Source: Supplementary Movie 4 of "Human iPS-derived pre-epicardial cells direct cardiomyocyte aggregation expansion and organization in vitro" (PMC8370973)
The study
The authors differentiate hiPSCs through lateral plate mesoderm into cardiomyocytes or pre-epicardial cells, grow the two types alone or together, and test how they affect each other.

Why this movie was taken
Before testing proliferation, the authors modified their cardiomyocyte protocol, aiming for a ventricular type of myocyte. hiPSCs were treated with the Wnt activator CHIR99021 for 48 h; from day 3 the retinoid receptor antagonist BMS-189453 was given for 96 h, for the first 48 h together with the Wnt inhibitor IWP-4. The text cites this movie for cells at about day 30. The description mentions no pre-epicardial cells in this culture. Single grey-scale panel, apparently transmitted light, no fluorescent marker or colour code. No clock or scale bar is printed; frame interval and magnification are not stated for this movie.

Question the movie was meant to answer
What do the cells look like after differentiation with this inhibitor, and what movement, if any, do they show?

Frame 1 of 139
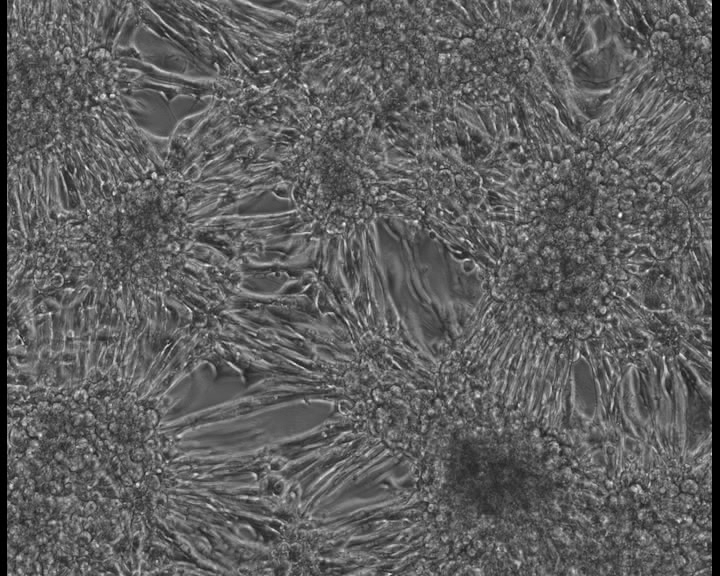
This culture is a self-organised sheet of hiPSC derivatives at about day 30, expected to be rich in cardiomyocytes. CHIR99021 pushes the stem cells into mesoderm by activating Wnt, and IWP-4 then blocks Wnt so that mesoderm can become cardiac. Retinoic acid signalling is known from other work to favour atrial fate, so blocking its receptors with BMS-189453 should bias myocytes toward ventricular. In such cells, an action potential admits calcium, which triggers further release from the sarcoplasmic reticulum. Myosin then pulls on actin and the sarcomeres shorten, while gap junctions pass the excitation to neighbours. The movie tests whether these cells work this way, together and rhythmically.

Here the cells have gathered into dense mounds of rounded cells, one thick enough to block much of the light at its core. Elongated, aligned cells run between the mounds as bundles, leaving cell-poor gaps. The straight strands and inward-curved gap edges suggest that the network is under tension, probably from cells pulling on one another and on their matrix. The bundles could carry force and perhaps excitation between mounds. Without a marker, myocytes cannot be told from fibroblast-like cells, nor ventricular from atrial, and one still frame cannot show contraction.

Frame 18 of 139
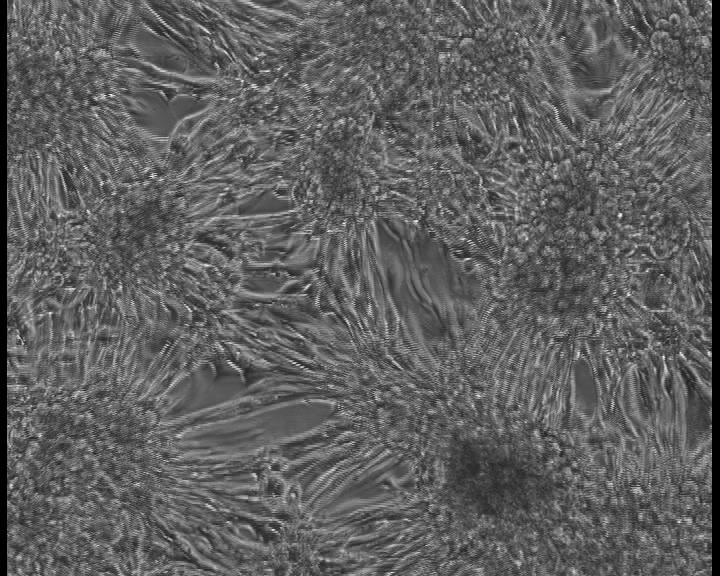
The cardiomyocytes have just contracted, after a long stretch of near-rest. From frame 1 to 17 the mounds spread very slightly, by under 1% in area, while the gaps between them narrowed, which looks like the slow end of an earlier relaxation. At frame 18 cells in most mounds and bundles appear doubled, because alternate lines show the sheet before and after one displacement; this does not tell how fast the cells moved. In the displaced lines nearly every mound has drawn inward, losing about 2–4% of its area, and the gaps have widened. A jolt to the dish would shift all cells one way, whereas neighbouring mounds here pull apart from each other.

The mounds are therefore where the tissue shortens, most simply because a calcium rise has engaged the sarcomeres, although nothing here reports calcium. The bundles between mounds lengthen by about 3–4%, so they carry force while being stretched. They may be fibroblast-like cells or weaker myocytes overpowered by the mounds. Mounds across the field had all shortened in the new image, which suggests electrical coupling. One event cannot show rhythm.

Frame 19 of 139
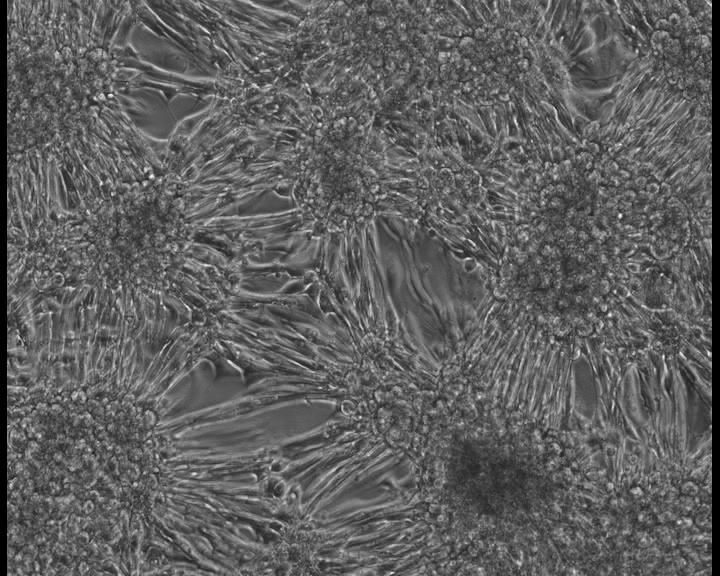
The sheet is now seen wholly in its contracted state. The cells lie where the displaced half of frame 18 already put them, so nothing further has moved, and their sharpness does not show that they braked at this moment. Each mound is compact, the gaps between mounds are about 4–8% larger in area than just before the twitch, and the rounded cell on the central gap's right rim has been drawn toward the right-hand mound. The left part of the mound below the gap has likewise been pulled toward its dense core.

This pattern identifies the phase as shortening rather than rest, because myocytes pull inward only when cross-bridges are engaged. Typical displacement is about 0.2% of the field's width, and the most mobile cells reach about 0.5%. The twitch is small because each mound works against its neighbours through the bundles and against its own attachments. Whether this is the exact peak is unknown. Attachments held, and a single displacement still leaves rhythm open.

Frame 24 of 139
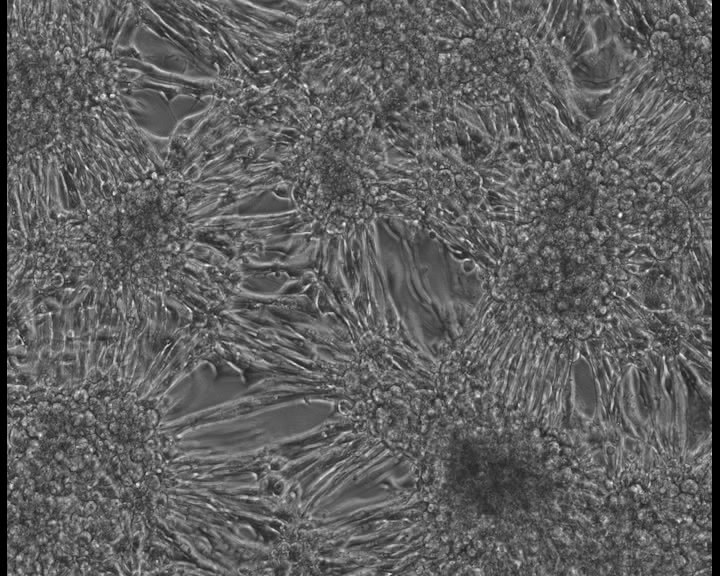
The cardiomyocytes have relaxed and the sheet has recoiled. Frame 24 shows the frame 19 deformation reversed almost everywhere, with mounds spreading, gaps narrowing and stretched bundles shortening again. The rounded cell on the central gap's right rim moves back from the right-hand mound, and the mound below the gap moves back from its dense core. About 88% of the contraction displacement has been undone, bringing cells close to their frame 1 positions, so the deformation is elastic and no cells have migrated.

Probably calcium has been pumped back into the sarcoplasmic reticulum or out of the cells, cross-bridges have let go, and the stretched bundles and matrix have pulled the mounds open. No separate contraction of mounds to the left is needed to explain the shift, since mounds across the field expand together. A small part of the shortening remains. In other hiPSC-cardiomyocyte sheets relaxation has a fast and a slow phase (PMC7511828), so this may be the join between them.

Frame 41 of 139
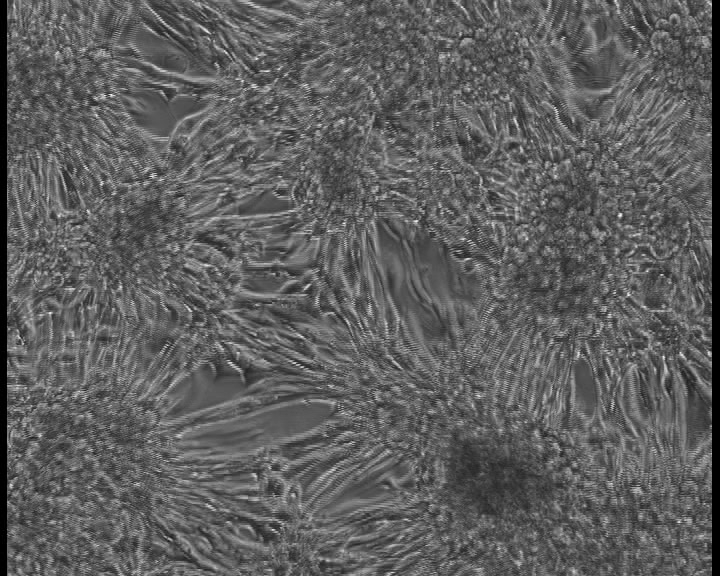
The cardiomyocytes contract a second time, after finishing a slow relaxation. Between frames 24 and 40 the mounds continue to spread a little, which completes the recoil that was about 88% done at frame 24. At frame 41 cells again appear doubled, because alternate lines show the relaxed sheet and the newly contracted one. In the displaced lines the mounds draw inward in the same directions as at frame 18, and the gaps widen, so this is a second contraction and not the return stroke of a slower beat.

The displacement matches the first within about 2%, as expected if a similar calcium rise engages the same myocytes each time; calcium itself is not seen. It comes 23 frames after the first, with nearly all the quiet time spent relaxed. hiPSC-cardiomyocytes often fire spontaneously in other work, and pacing is not mentioned for this culture. Cells beside the small gap further right move much less than those in the mounds, but that gap widens too, so they are being pulled rather than spared. One interval suggests a rhythm but does not prove it.

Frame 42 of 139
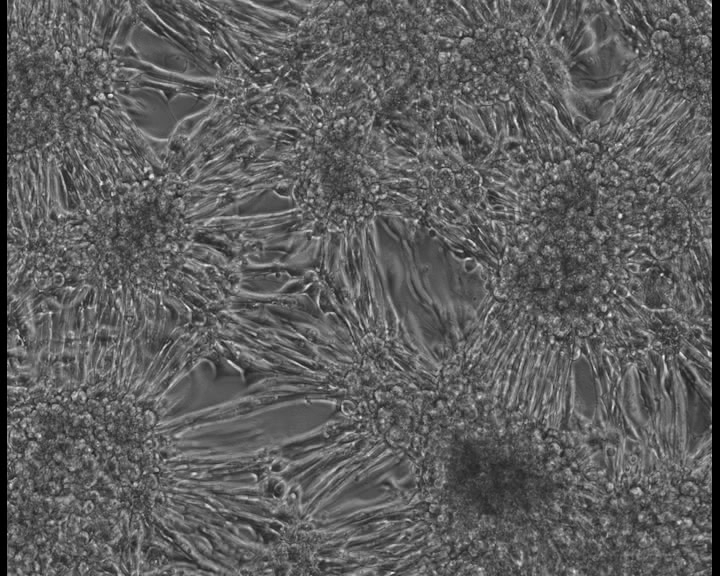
The sheet is again in its contracted state, with the cells where the displaced half of frame 41 already placed them. The mounds are compact, the gaps wide, and the rounded cell on the central gap's right rim is once more drawn toward the right-hand mound. The branched cell edges further left hardly move in either beat. Those cells probably sit where opposing mounds balance their pull, or are more firmly attached.

The arrangement repeats frame 19 closely, with each mound again losing about 2–4% of its area. Repetition of the same map of shortening mounds and stretched bundles means that the division of labour belongs to the tissue's structure and is not an accident of one twitch. Mounds on all sides are contracted in the same image, which fits activation through gap junctions, with bundles and passive cells pulled along. Mechanical linkage alone could spread movement, but would more simply drag neighbours one way than make each mound shrink toward its own interior.

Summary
This hiPSC-derived sheet beats. The mounds of rounded cells are where it shortens, and the aligned bundles between them are stretched. In each beat the mounds lose about 2–4% of their area, the gaps between them widen by about 4–8%, and measured bundles lengthen by about 3–4%. Probably, excitation spreads through gap junctions, calcium rises and sarcomeres shorten; none of these is reported directly.

Contraction appears at frame 18 and fills frame 19. By frame 24 about 88% of it has been undone, and a slow tail of relaxation follows until the next contraction at frames 41–42. Over the whole movie there are six contractions, at frames 18, 41, 64, 87, 110 and 133, with the same pattern each time. Attachments hold and there is no visible net migration.

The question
The movie answers it partly, and well for movement. The cells form dense mounds joined by elongated, aligned cells around cell-poor gaps (frame 1), and they contract and relax repeatedly and in coordination. Typical displacement is about 0.2% of the field's width, and up to about 0.5%.

Beats recur every 23 frames. They are not a looped clip: the sheet drifts slightly, and displacement grows by about 12% over the six beats, through stronger shortening or a slowly shifting sampling point. Each beat contains only about four separate images, repeated to fill the video, so stroke speed, true peak and fine irregularity cannot be measured. If the file plays in real time at 25 frames per second, usual for this video format, the period is 0.92 s; the recording speed is not stated and such sparse sampling could hide a faster rate. Ventricular identity, myocyte purity and the inhibitor's effect are not tested: there is no marker or untreated control.

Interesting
First, the mounds shorten while bundles lengthen, although the movie's legend calls the myocytes elongated. Bundle cells may be passive, or myocytes too weak to shorten against the mounds; lengthening does not exclude active tension. The strain pattern is clear, its cellular basis is not. Calcium imaging with traction-force mapping, then troponin T and vimentin staining in the same field, would separate these; cutting single bundles by laser would show how much tension they bear.

Second, relaxation is mostly complete within one image and then continues as a small slow tail. Fast and slow relaxation phases are known from other hiPSC-cardiomyocyte sheets and have been linked to calcium removal (PMC7511828), but viscous recoil of stretched cells and matrix could look the same. Confidence in the tail is good, in its cause low. High-speed imaging of calcium and motion together, with and without inhibition of the sarcoplasmic calcium pump, would test this.

Third, mounds across the field are contracted in the same image and relax together, without a visible travelling wave. Each shrinks toward its own interior, so simple dragging by one active mound is unlikely and fast electrical coupling is favoured. The sampling is too coarse to exclude a wave. High-speed voltage imaging, with gap-junction block, would show how excitation spreads.

